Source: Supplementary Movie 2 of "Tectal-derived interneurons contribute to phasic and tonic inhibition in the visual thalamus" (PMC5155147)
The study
The authors ask where the local inhibitory interneurons of the mouse dorsal lateral geniculate nucleus (dLGN) come from during development, and what kind of inhibition they provide to thalamic relay neurons.

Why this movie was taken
It follows live cells to complement measurements of cell shape in fixed tissue. It shows a 250 µm coronal brain slice containing the dLGN, from a Sox14Gfp/+ mouse at postnatal day 0.5, kept in culture for 16 h before imaging. GFP (shown in greyscale) reports cells expressing Sox14, a transcription factor gene often associated with GABAergic neurons in subcortical brain regions. Confocal microscope, x25 water-immersion objective, 37 °C; one image every 60 min over a stated 26 h period (26 frames in the file). The view is a staircase-shaped mosaic of stitched fields; solid black blocks are areas not imaged. No clock, scale bar, orientation marks or region outlines are visible in the frames supplied, so the dLGN boundary and the dorsal and medial directions are not marked.

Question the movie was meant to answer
Do the GFP-positive cells change position in the slice over time, and if so, which cells and in what direction?

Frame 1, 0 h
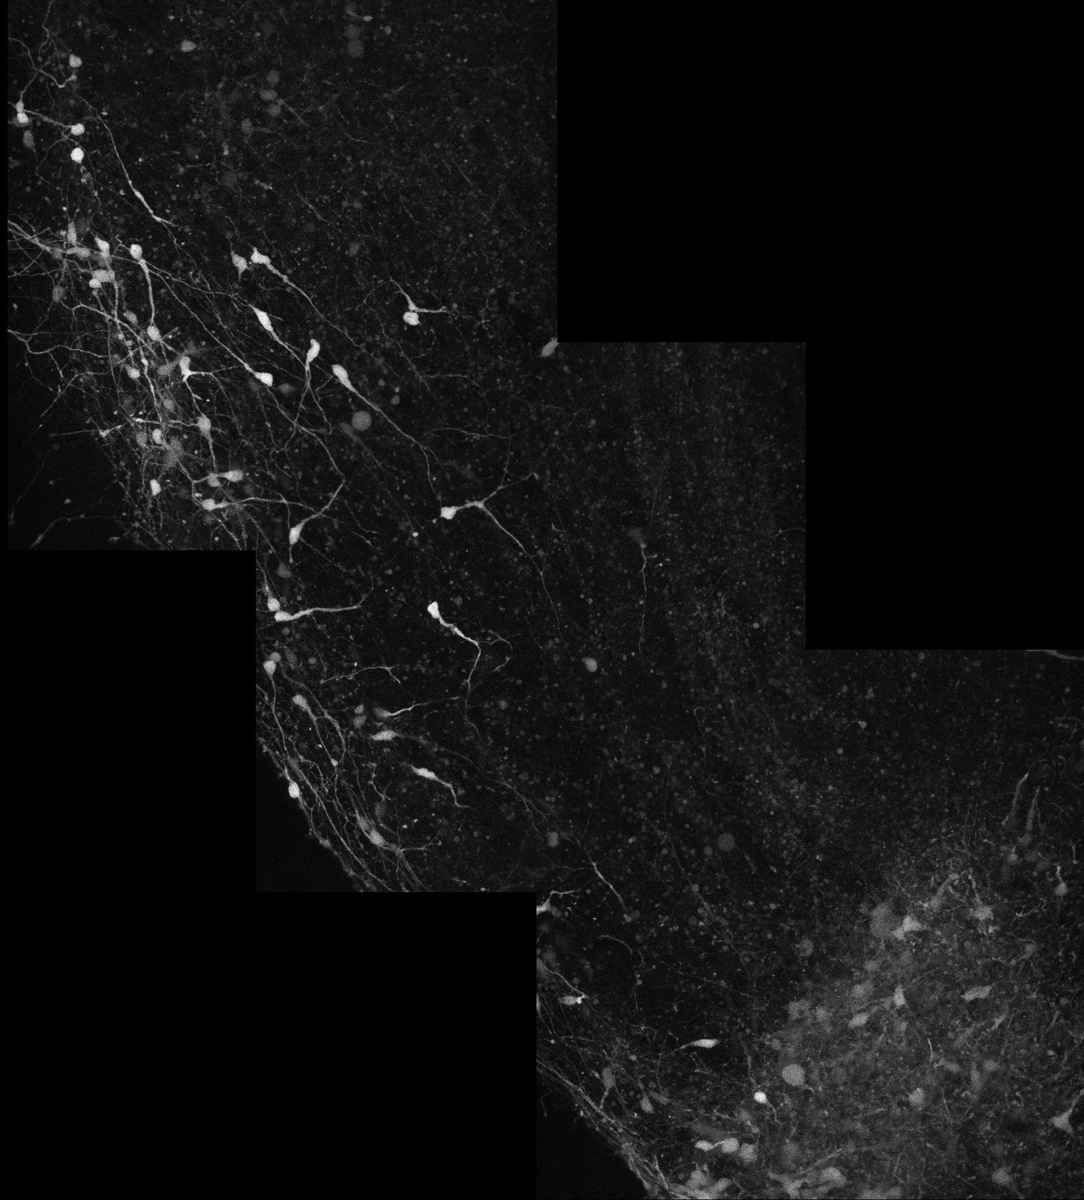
The visual thalamus at birth is still assembling its inhibitory network: relay neurons, which will pass retinal signals to cortex, are in place, while the GABAergic interneurons that will restrain them are sparse and immature. In other work, the rostral thalamic lineage that forms the intergeniculate leaflet and contributes to the ventral geniculate expresses Sox14, so a GFP-positive cell near the dLGN could be local or an arrival from elsewhere. This culture asks whether such cells relocate, and along what route.

GFP-positive cells already occupy distinct territories. Many crowd along the curved outer margin, probably the pial surface near the optic tract, among fibres running parallel to it. A sparser set lies deeper in mostly GFP-negative tissue, and a separate dense population with GFP-rich neuropil is probably the ventral geniculate or leaflet.

Several sparse cells look like migrating neurons: an elongated soma carries one dominant process, sometimes forked, as a leading process would be. Many of these point along the margin toward the dense population, others inward or the opposite way, so no single heading is established. Simple shape also fits early dendrite or axon growth by a stationary cell; only soma displacement in later frames can separate these.

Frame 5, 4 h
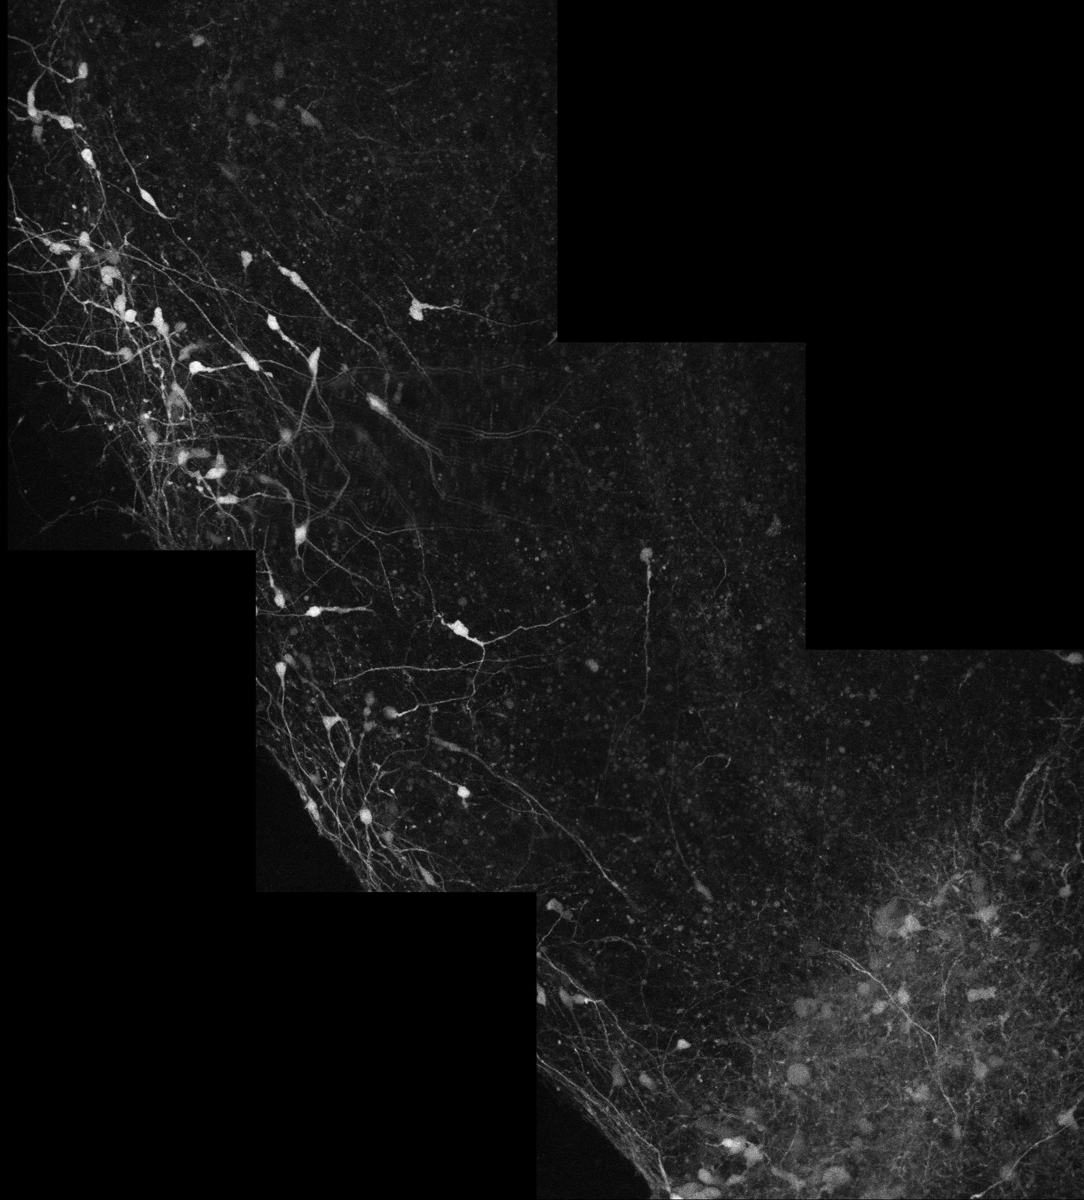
The sparse GFP-positive cells are migrating: several somata advance into their leading processes, so stationary outgrowth no longer explains them. Movement is stop-and-go. One cell near the margin heads inward during the first two hours, then pauses; the forked cell deeper in advances mainly between 2 and 3 h; two others barely move at first, then step along the margin toward the dense population between 2 and 4 h. This fits saltatory nuclear translocation, where the process explores first and motors pull the nucleus after it, though the cytoskeleton is not imaged. The forked cell also extends a long side branch, probably sampling alternative routes.

Most cells in the dense population hold position, arguing against slice drift. Headings remain mixed.

One branched neuron withdraws its processes instead: its soma and its branch point round into two bodies by 2 h, persist at 3 h and are gone by 4 h. Death is likeliest, of one fragmenting cell or two touching neighbours. Division is unlikely, because Sox14 switches on as cells leave the cell cycle [PMC7906600].

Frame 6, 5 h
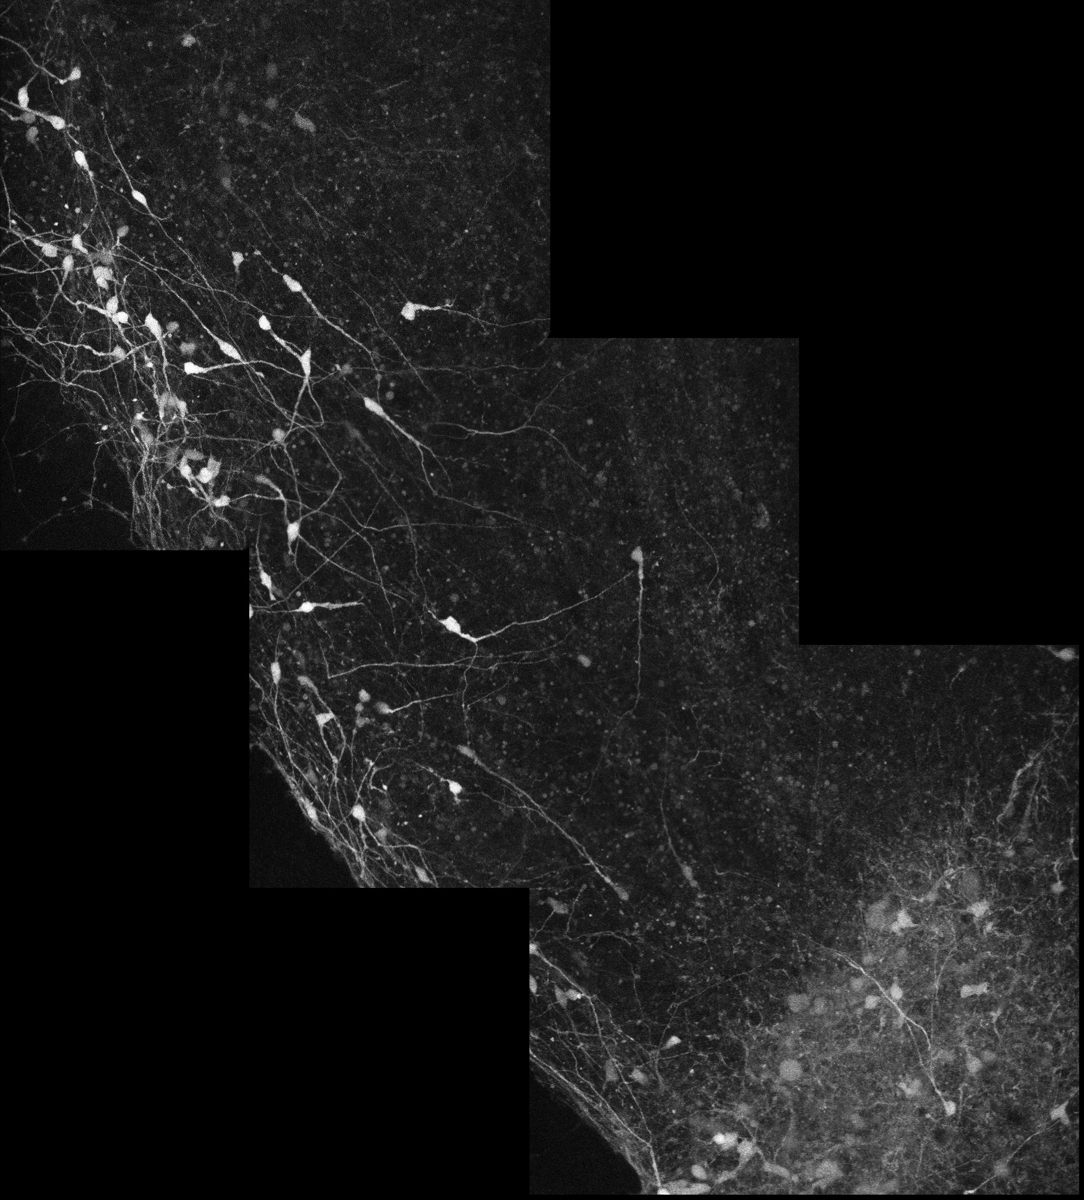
The sparse GFP-positive neurons keep migrating, with neighbours in different phases of the cycle and travelling in opposite directions. A deeper cell takes a clear step, its soma advancing about a soma length toward the dense population along a long process. The far end of that process barely moves and now carries a faint soma-like body, so two facing cells may share this path, and the shortening cannot be assigned to one leading process. A cell nearer the margin steps the same way, but another close to it moves back along its thick, oppositely directed process, so this is not one-way flow.

The forked cell's soma pauses while one branch lengthens inward to overlap another cell's process; contact cannot be judged. Its other branch thins and becomes beaded, so the cell may be giving up that route.

Not every cell in the dense population is settled. One soma there advances about a soma length into its process, which points toward the sparse tissue, while its neighbours hold still. It may be leaving, but one step cannot show that. The whole field brightens at this hour, so the brighter cells do not imply stronger Sox14 expression.

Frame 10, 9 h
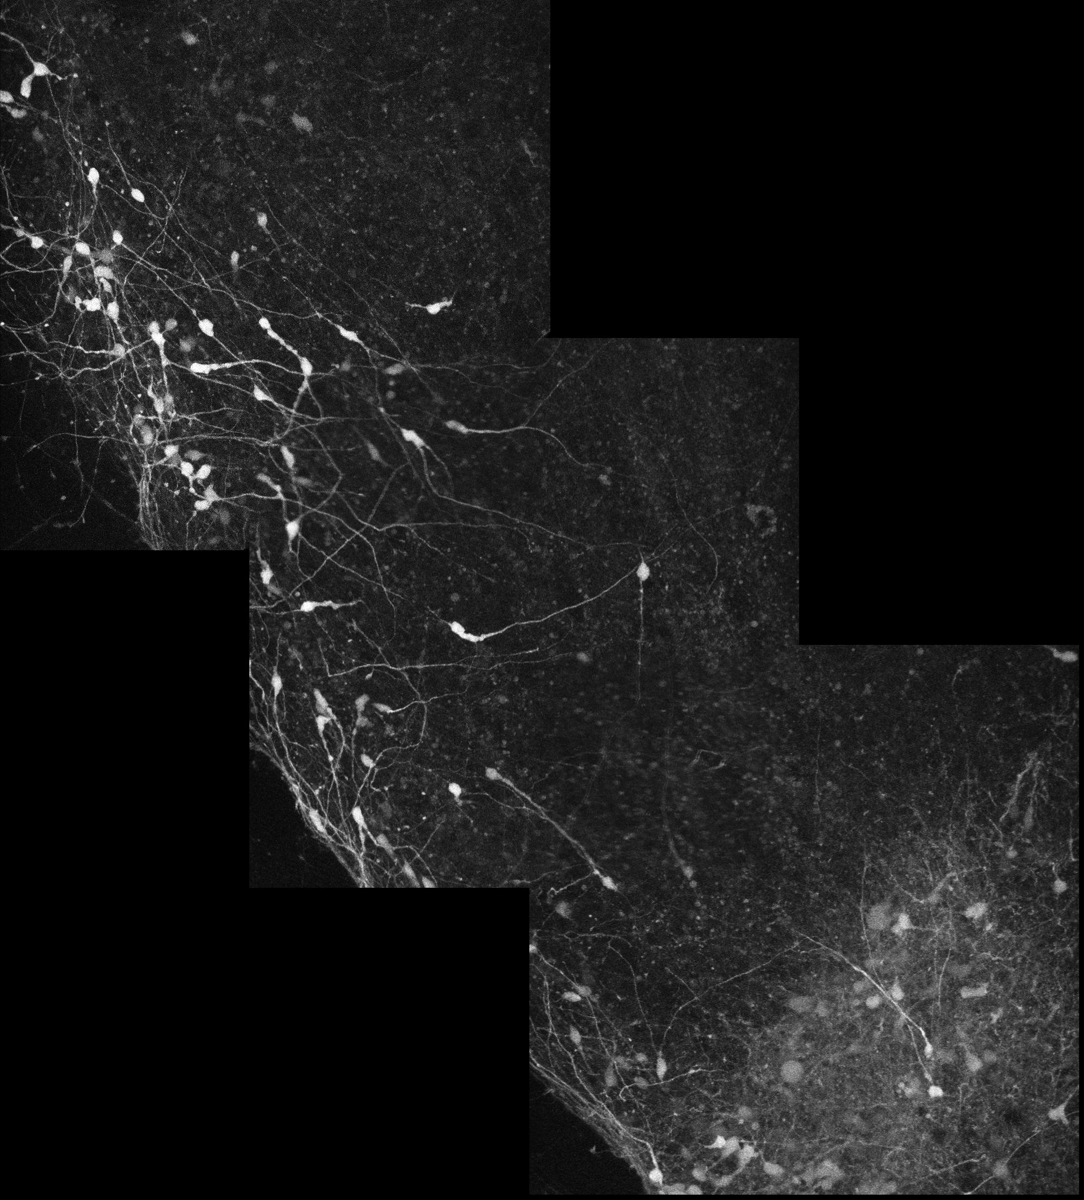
The forked neuron deeper in has settled on one route: its beaded second branch is reduced to a remnant by 6 h and gone by 7 h, while the inward branch thickens near the soma. This probably reflects stabilising one branch and withdrawing its rival before the nucleus moves.

Other sparse neurons migrate by saltatory steps, several near the margin advancing deeper and along it toward the dense population. Two both step mainly between 6 and 7 h; one then pauses, while the other steps again between 8 and 9 h. Another soma brightens from 7 h and moves inward behind a process already visible at 5 h, probably rising into the imaged depth. Traffic remains two-way: a cell among these jumps back between 5 and 6 h, then stops, and at the end of the margin far from the dense population a neuron travels out of the imaged field.

In the dense population, the candidate leaver advances again while its neighbours hold. A second soma emerges ahead of it by 8 h, on a separate process already running alongside at 5 h, so two neurons probably set out along converging paths. Along the long deeper process the far soma edges toward the other only between 5 and 6 h.

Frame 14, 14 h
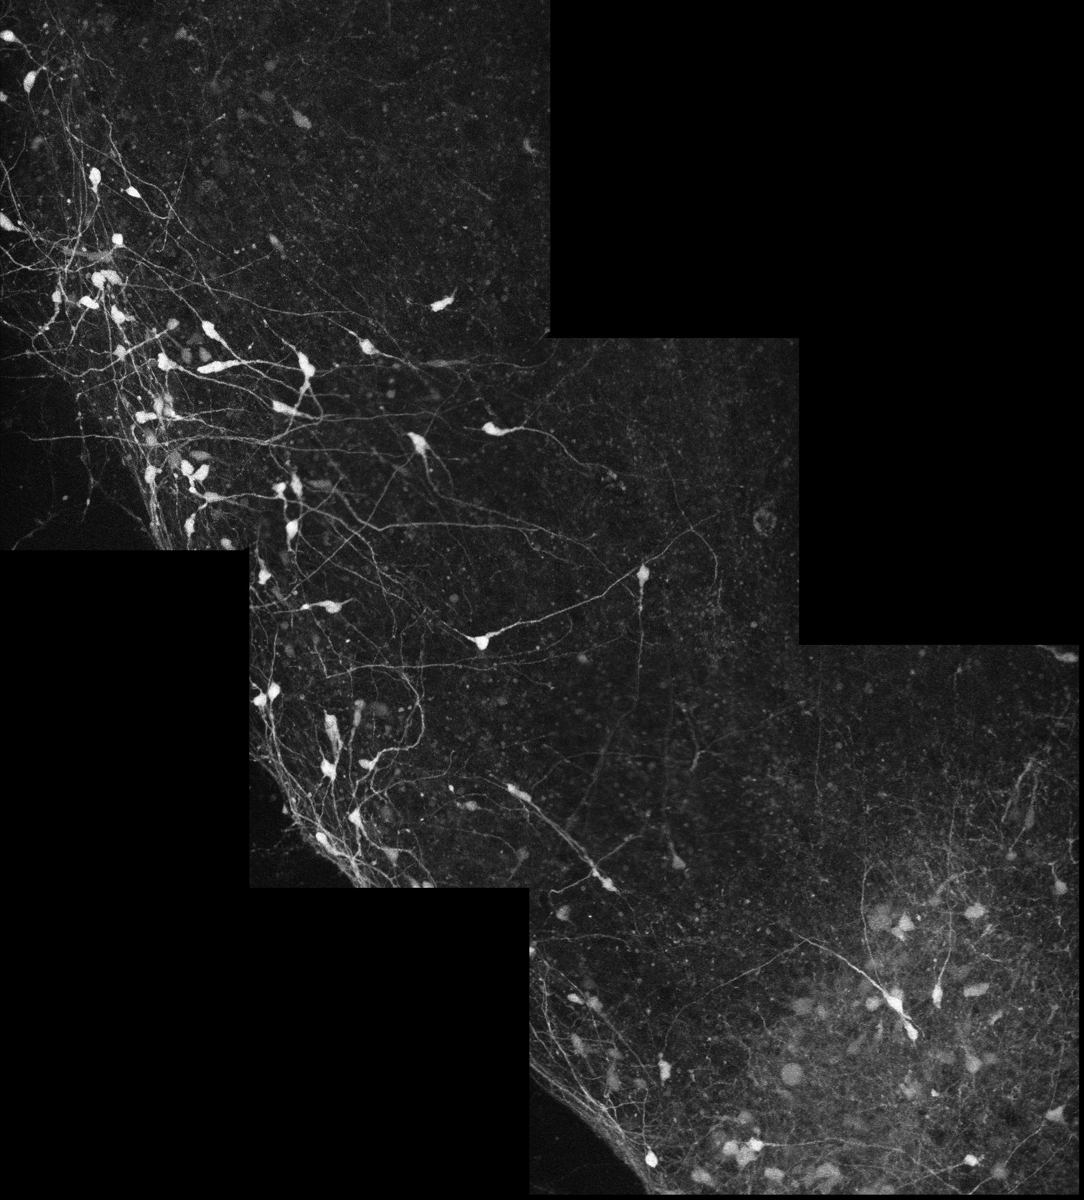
The Sox14-expressing neurons near the margin now advance mostly inward, drawing their somata along processes already laid down. Pace varies between neighbours: one deeper cell steps mainly between 8 and 10 h, another advances a little each hour, and a third waits behind a thick process until 12 h, then moves into it by 14 h. Another travels along its process between 10 and 12 h to overlap a nearly stationary neighbour, whose position could mark a shared path, though contact is unresolved. The formerly forked neuron pulls its soma to the old branch point mainly between 10 and 11 h, leaving a thin trailing process where it came from.

In the dense population, two neurons move in tandem toward sparse tissue, each about three soma lengths, while neighbours hold, so departure is now sustained. The rear one takes the larger step between 10 and 11 h and closes on the front one, which by 14 h overlaps a stationary cell. Another neuron appears beside them by 12 h, its soma at the base of a process visible since 4 h.

Along the deeper long process, only the upper soma advances, weakening the idea of opposing travel there. A nearby cell that had rounded up by 3 h disappears between 12 and 14 h, probably dying.

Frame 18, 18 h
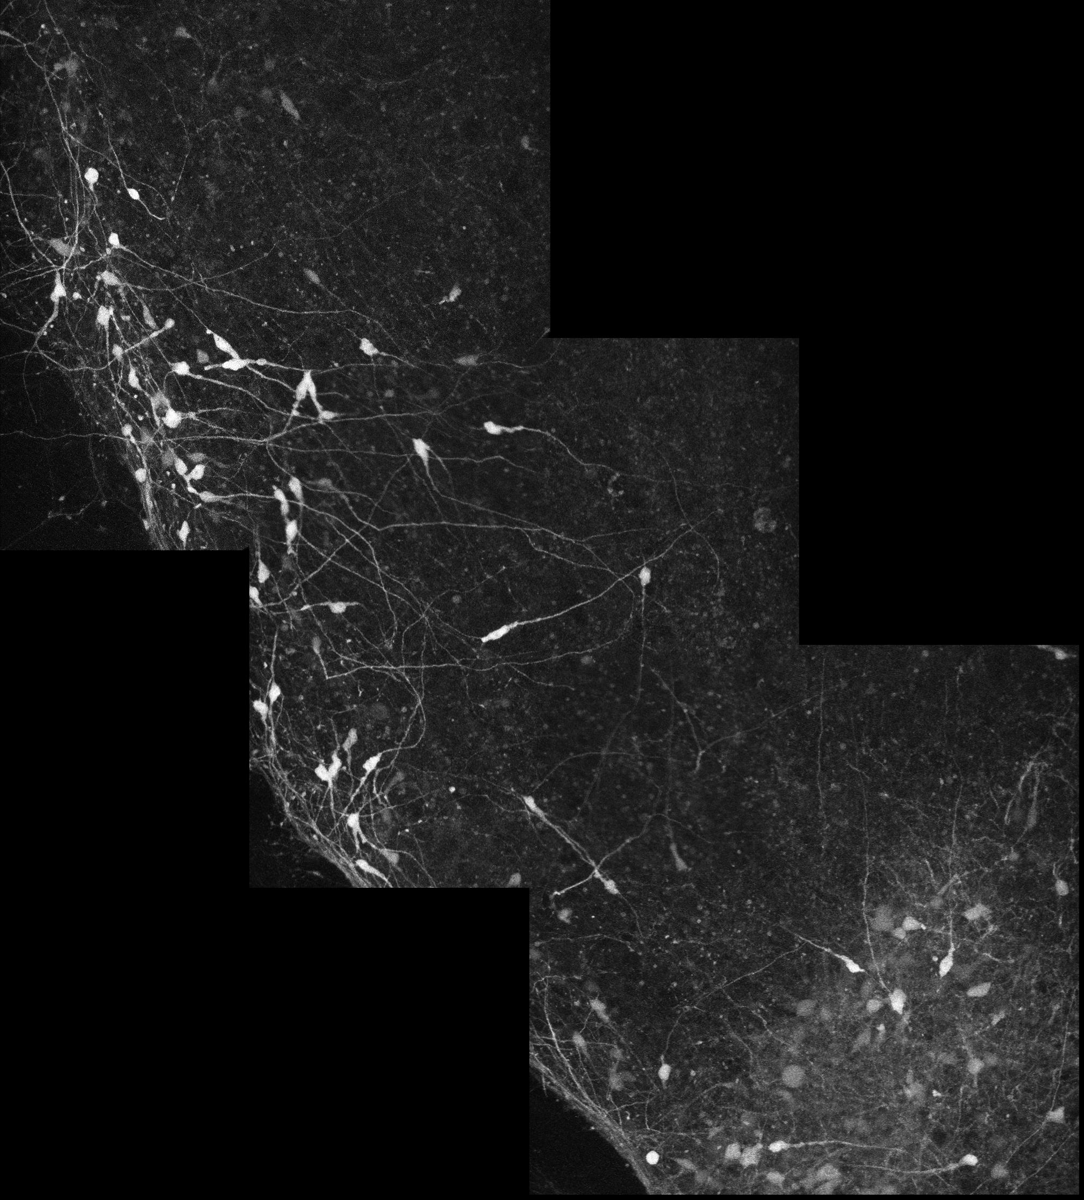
The Sox14-expressing neurons continue their stop-and-go migration. The mid-field neuron that earlier gave up its second branch now stretches its soma into the kept inward process, mostly after 16 h, while the thin process trailing behind it fades. Nuclear movement thus comes hours after the branch was chosen, which fits the process selecting the route and the cell body following later.

Near the margin several somata edge inward, one making its main step between 16 and 17 h. Beside it, the two neurons that came together by 12 h slide into the base of a fork and both arms thicken, so each may be entering its own arm. Not all traffic is inward: farther along the margin, two neurons with processes pointing back to the fibres move toward the margin and the dense population. Several deeper somata pause, while along the long deeper process the upper soma again advances.

In the dense population, the front neuron moves on toward sparse tissue and a clear gap opens. The rear one stops beside a stationary cell by 18 h, its leading process now running in a different direction, which confirms two cells. Others there also move: one steps along its process, mainly between 16 and 17 h, and another leaves a cluster near the margin from 14 to 16 h.

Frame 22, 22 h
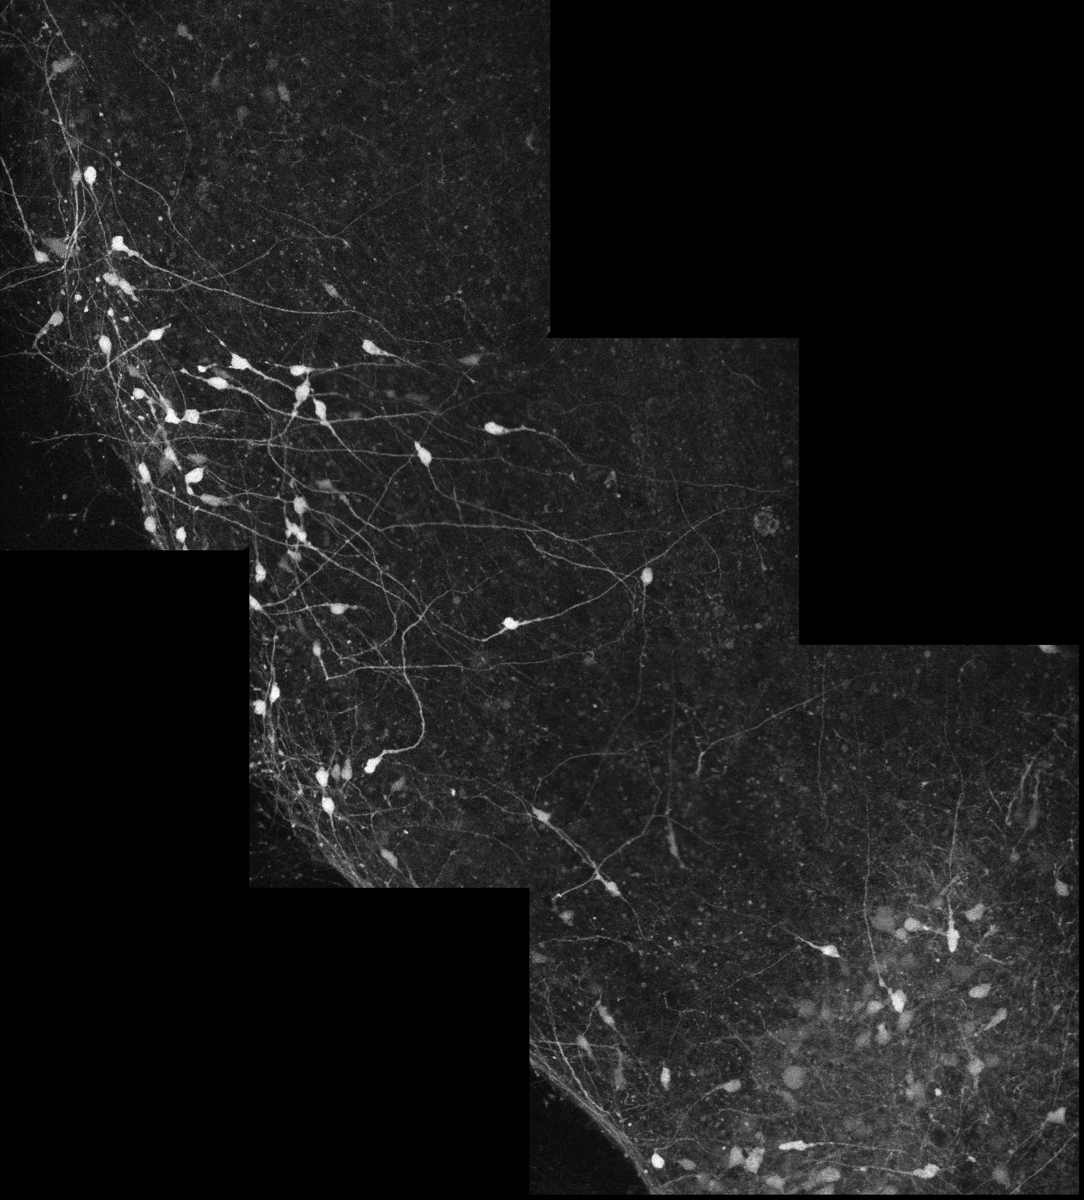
The Sox14-expressing neurons are still migrating in bouts, and a knot of cells just inside the margin now spreads inward. The two neurons that had overlapped at the fork separate, one soma filling each arm from 19 h and standing apart by 21 h, so neighbours that shared a path have taken different branches. Another cell joins them in two steps, before 19 h and after 20 h; its process already carries a small swelling at 18 h where the soma arrives an hour later, resembling the dilation that precedes nuclear movement in other migrating interneurons. One behind it starts moving only after 20 h.

The mid-field cell that had stretched into its inward process completes a step by 19 h, then pauses with a trailing process. Closer to the margin, a nearly stationary soma loses its opposite process between 21 and 22 h and keeps a thick, curved inward one, probably polarising before it moves.

In the dense population, the front neuron moves farther toward sparse tissue while the rear one holds, its process still extended. Near the margin, a small neuron loses its process, rounds by 21 h and vanishes by 22 h, probably dying.

